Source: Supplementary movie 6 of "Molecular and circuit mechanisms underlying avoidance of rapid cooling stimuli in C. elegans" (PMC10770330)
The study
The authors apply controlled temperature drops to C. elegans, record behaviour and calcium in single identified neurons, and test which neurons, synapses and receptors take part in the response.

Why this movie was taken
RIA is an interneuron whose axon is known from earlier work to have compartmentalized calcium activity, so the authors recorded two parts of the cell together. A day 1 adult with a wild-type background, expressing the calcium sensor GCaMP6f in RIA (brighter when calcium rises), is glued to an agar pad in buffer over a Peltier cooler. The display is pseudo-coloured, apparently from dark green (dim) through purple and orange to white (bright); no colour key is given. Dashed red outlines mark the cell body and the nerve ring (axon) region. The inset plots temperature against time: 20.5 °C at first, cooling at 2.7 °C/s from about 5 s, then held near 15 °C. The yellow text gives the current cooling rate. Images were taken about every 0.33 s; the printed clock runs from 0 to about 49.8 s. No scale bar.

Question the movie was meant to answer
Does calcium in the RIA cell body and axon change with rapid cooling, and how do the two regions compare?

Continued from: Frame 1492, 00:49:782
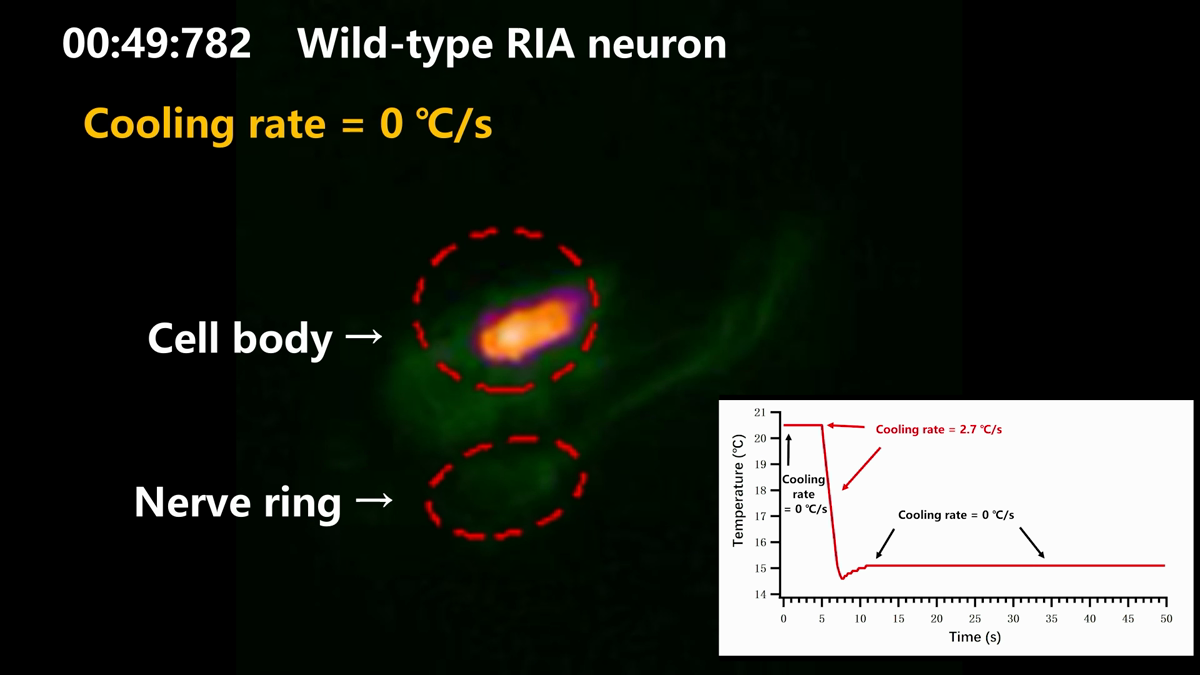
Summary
RIA is a head interneuron that takes in sensory and motor signals along its axon and talks to head motor neurons. At rest (0 s, 20.5 °C), GCaMP6f was strong in the soma and faint in the axon, a contrast that partly reflects cell volume. Cooling began at 5 s and reached about 14.6 °C by 7.6 s; during the ramp the nerve ring brightened slightly and the soma did not. The axon then climbed from about 7.4 s and the soma from about 8.0 s. Both peaked at 10.0 to 10.4 s, and the curved process brightened too. The worm stayed near 15.1 °C while the soma returned to its pre-cooling signal by about 20 s; the axon lost a little under half of its rise by 14 s and the rest only by about 33 s. No second transient followed up to 49.8 s. Delayed synaptic drive followed by adaptation and calcium extrusion probably explains this time course, though neither inputs nor synapses were visible. From about 33 s both compartments dimmed slowly in proportion, most likely through bleaching.

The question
The movie shows that calcium rises in both compartments after rapid cooling, with a shared peak. Compare 7.0 s with 10.0 s: the axon goes from barely visible to a bright streak, and the soma's bright zone grows by nearly half. If the colour scale is linear, the axon's brightest patch rises nearly threefold above background and the soma by about a quarter. The soma's whitest core is clipped, so its rise is a minimum. By 14.0 s the soma has lost about two thirds of its rise and the axon less than half, so the compartments rise alike but the axon recovers later. The cell moved by more than half a soma length between 8 and 11 s, so focus changes affect these sizes, and motor feedback could contribute. One trial without an uncooled control cannot prove that cooling caused the rise. In the companion movies, however, ASH and AIZ cell bodies also brighten from about 8 s under the same ramp, while ASH shows no such rise at 0.4 °C/s. That favours a response to fast cooling, although RIA itself was not shown at the slow rate.

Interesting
1. RIA rises mainly after the fast part of the ramp, during the last cooling and a slight rebound. ASH and AIZ cell bodies show a similar lag in other animals, so heat transfer or sensory delay may explain more of it than the steps between those neurons and RIA. Confidence in the timing is high, in the cause low. Ramps without the rebound and simultaneous recording of ASH, AIZ and RIA would separate these.

2. The axon's signal outlasts the soma's by many seconds. Slow local clearance or persistent input to the axon could cause this, or a stretch that stayed in better focus after the head moved; the curved process also stayed bright until about 28 s. Confidence is moderate. Fast volumetric imaging with a calcium-insensitive red marker, with and without GAR-3, would test it.

3. Both compartments end dim, and the soma ends below its starting signal. ASH and AIZ also dim late in their movies, including under slow cooling, so bleaching is likeliest, but every one of these worms was also held cold and resting calcium may fall. Confidence in the decline is high, but low that calcium contributes. Uncooled recordings under identical illumination, a reference fluorophore and rewarming would distinguish them.

